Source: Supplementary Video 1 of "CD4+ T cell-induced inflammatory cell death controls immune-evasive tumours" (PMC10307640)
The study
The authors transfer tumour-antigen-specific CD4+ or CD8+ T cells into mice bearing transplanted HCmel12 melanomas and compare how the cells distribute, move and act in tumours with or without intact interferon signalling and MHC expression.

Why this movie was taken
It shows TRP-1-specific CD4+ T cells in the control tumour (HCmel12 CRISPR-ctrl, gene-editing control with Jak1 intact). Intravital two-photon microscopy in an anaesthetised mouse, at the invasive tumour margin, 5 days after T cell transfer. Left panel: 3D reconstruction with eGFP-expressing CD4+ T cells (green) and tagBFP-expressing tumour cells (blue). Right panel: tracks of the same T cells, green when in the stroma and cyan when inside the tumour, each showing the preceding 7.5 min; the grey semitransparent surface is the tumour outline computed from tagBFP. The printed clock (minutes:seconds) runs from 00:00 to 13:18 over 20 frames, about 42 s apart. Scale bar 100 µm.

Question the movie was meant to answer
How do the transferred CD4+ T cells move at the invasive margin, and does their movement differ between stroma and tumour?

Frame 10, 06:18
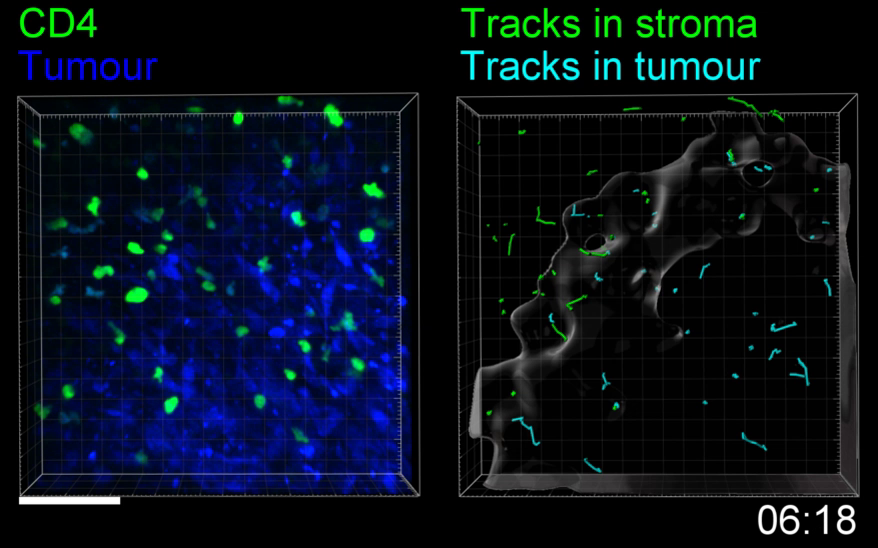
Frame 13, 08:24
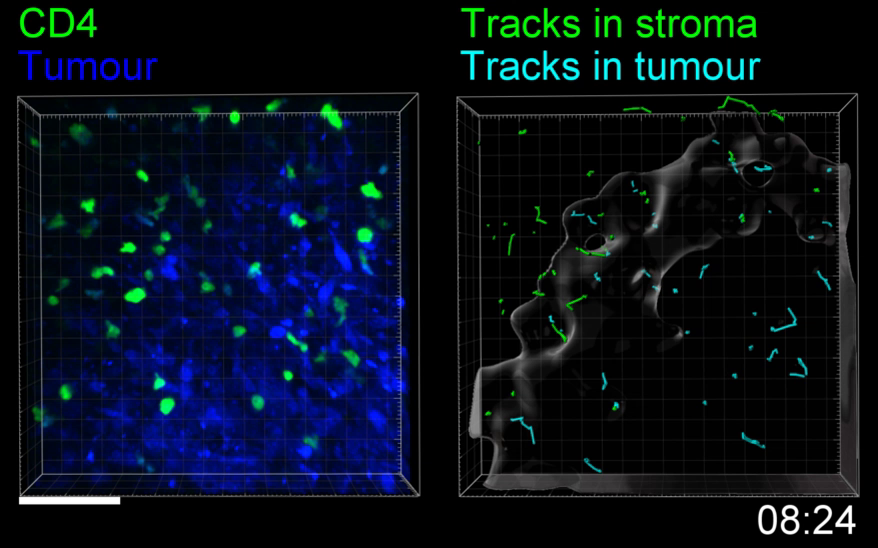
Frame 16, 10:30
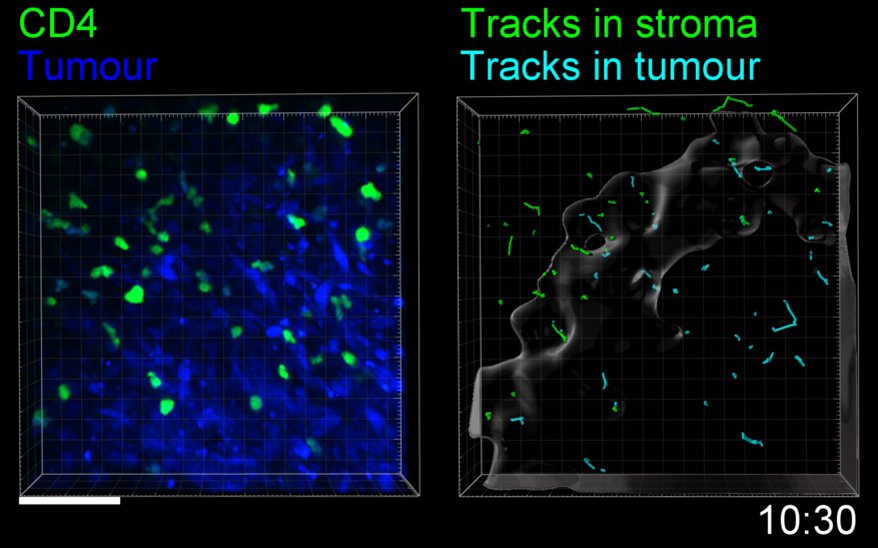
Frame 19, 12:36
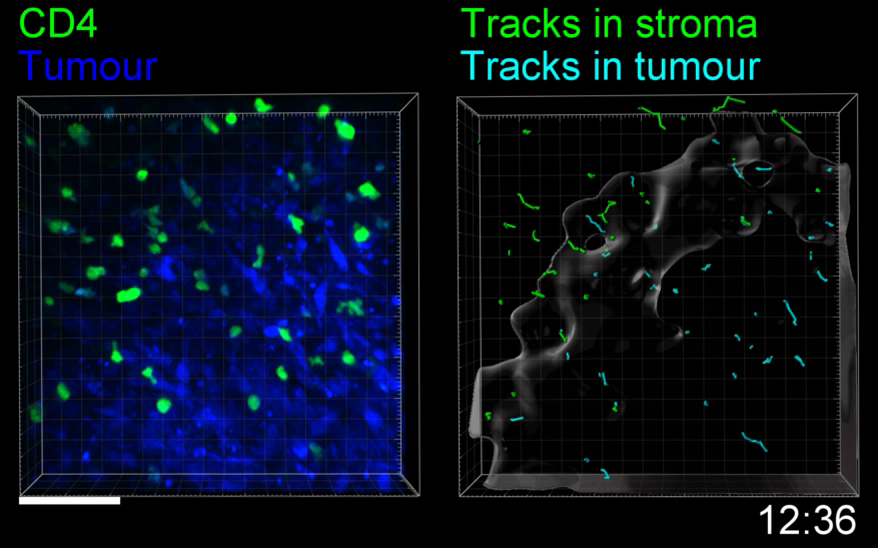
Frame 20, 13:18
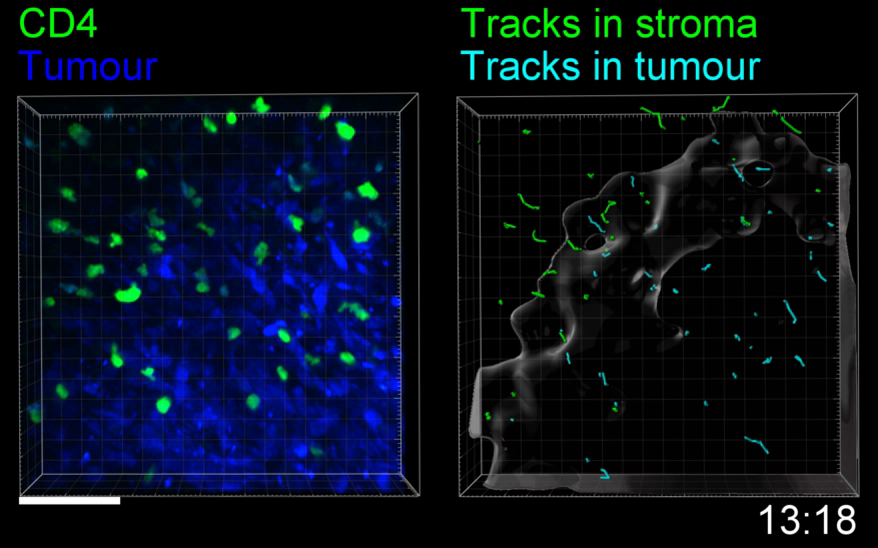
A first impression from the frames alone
A T cell squeezes toward one tumour cell, gathers its rear and stays for about five minutes. Seen: the T cell stretches with a narrowed waist at 08:24-09:06, its leading end stays beside the rounded tumour cell, the rear catches up, and it remains there to 13:18. The whole transition from moving to dwelling is captured. Known: antigen recognition slows T cells, and tumour cells can show MHC II after IFN-γ acts through Jak1. Inference: this may be a direct contact with a tumour cell, but a hidden presenting cell or a tight space could also hold it.

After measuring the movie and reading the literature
T cell hops between two resting spots
One T cell that had already rested for about eight minutes stretched, hopped 16 micrometres to a spot that looks adjacent to a bright tumour cell and rested again until the movie ended, and nothing in the movie shows that this tumour cell is what held it.

The tests that would settle whether this T cell recognises the tumour cell (depth, activation reporter, labelled presenting cells, MHC-II-deficient tumours) cannot be run on this movie. What follows concerns one cell.

Seen: the shape change is real. After drift correction, one T cell inside the tumour puts out a protrusion at 07:42, is a 30 µm dumbbell at 08:24, drags a tail at 09:06 and is compact by about 10:30. It is one cell, since the old site empties as the new one fills. Its edge lies within one pixel, in projection, of the rounded tumour cell in 8 of 8 frames from 08:24 to the end.

Seen, and against the reader's account: this was not a moving cell that stopped. It had rested for 7.7 minutes with about 1 µm net movement, made one 16 µm hop at up to 9 µm/min and rested again until the movie ended. The first resting site was itself beside another tumour object, in 12 of 12 frames at a low blue threshold and 0 of 12 at a high one. So the cell may have gone from tumour neighbour to tumour neighbour, and contact depends on where the threshold is set.

Does a bright tumour neighbour hold T cells here? Nothing shows it. Interior T cells touch bright tumour objects in 27.8% of cell-frames and 28.5% by chance. Steps in contact are less often arrested (25% against 47%). Four of 12 interior tracks dwell 7-13 minutes with no such contact. Across the 12 tracks more contact goes with less arrest (Spearman -0.61, p = 0.035), but within tracks the result is evenly split (3 higher, 3 lower, 1 equal). The sample is small, dim tumour cells are unscored, and this cell's own steps are uninformative (54% against 50%). Recognition in this one case is therefore neither shown nor excluded.

The source paper reports arrest of these cells in stroma and tumour, and CD11c contacts that need antigen and MHC-II. CD11c cells are unlabelled here, so a hidden presenting cell remains possible. Direct recognition is plausible in general, and alternating arrest and migration in tumours is established.

A small technical point: the authors' drawn track breaks at this hop and restarts 15 µm away. This is seen for one cell; 7 of 53 fast steps in my tracks are mostly undrawn, some perhaps by my own error, so it is no objection to their speeds.

Conclusion: most likely ordinary stop-and-go behaviour; cause of the dwells untested; low novelty.

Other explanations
1. MHC-II-dependent recognition of the rounded tumour cell, or of tumour cells at both sites (about 10%). For: 1 px projected gap in 8 of 8 frames from 13 on; a tumour object also beside the first site; MHC-II is found on tumour cells around CD4/CD11c clusters in control tumours. Against: no enrichment; no slowing in contact; across 12 interior tracks more contact goes with less arrest (Spearman -0.61, p = 0.035); depth unknown (4 µm z-steps).
2. A hidden CD11c+ presenting cell at one or both sites (about 20%). For: arrest on such cells depends on antigen and MHC-II in this model (Fig. 2g-l; examples). Against or untested: not labelled here.
3. Mechanical holding in a tight space: fits the waist during the hop; does not by itself explain the second dwell of a compact cell (inference). Not separable from the main reading here.
4. Two cells passing, or a link error: rejected, the old site empties as the new one fills.
5. Drift or splice: rejected, neighbours stay registered.

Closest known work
Nearest: PMC10307640 (source, opened in parts): same cells, same arrest in the tumour, CD11c contacts that need antigen and MHC-II; it does not follow this cell or score tumour-cell contact.
PMC9913970 (opened in parts): T cells in pancreatic tumours alternate slow migration with arrest, and the arrest coefficient is higher in antigen-bearing tumours; differs in being CD8+ cells.
PMC3995058 (opened in parts): review; TRP-1-specific CD4+ T cells can kill MHC-II+ B16 melanoma directly; no live contact.
PMC12759086 (search result only): imaging of MHC-II+ activation niches.
What is left as new: only the single-cell sequence and the break of its drawn track, neither a new kind of behaviour.

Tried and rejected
Enrichment at bright tumour cells: 27.8% observed, 28.5% random, none. Slowing in contact: all tracks 38% of 93 steps arrested in contact, 46% of 594 without; interior only, 25% of 60 against 47% of 159; 3.5-min windows that dwell, 12.5% of 56 in contact against 69.6% of 115 without. Steps and windows within a track are not independent. Track level: Spearman -0.61, p = 0.035, n = 12; within track, of 7 testable, arrest is higher in contact in 3, lower in 3, equal in 1. So no slowing is shown, and a true opposite effect is not claimed.
Went against my first draft: I had described the first dwell only by its distance from the rounded cell; a check shows another tumour object beside it (12 of 12 frames at threshold 140).
Two cells: rejected. Drift: rejected. Cyan tint of the leading end as uptake: not supported, mean blue in the cell 75-99 before and 95-115 after. Jak1-KO movie: 23 of 32 tracks of 6 or more frames have a dwell of at least 6 min, but with 90 s sampling, a looser 4.5 px limit, stroma and tumour mixed and no drift correction, so it is not a fair control. A first drift script failed and was rerun.

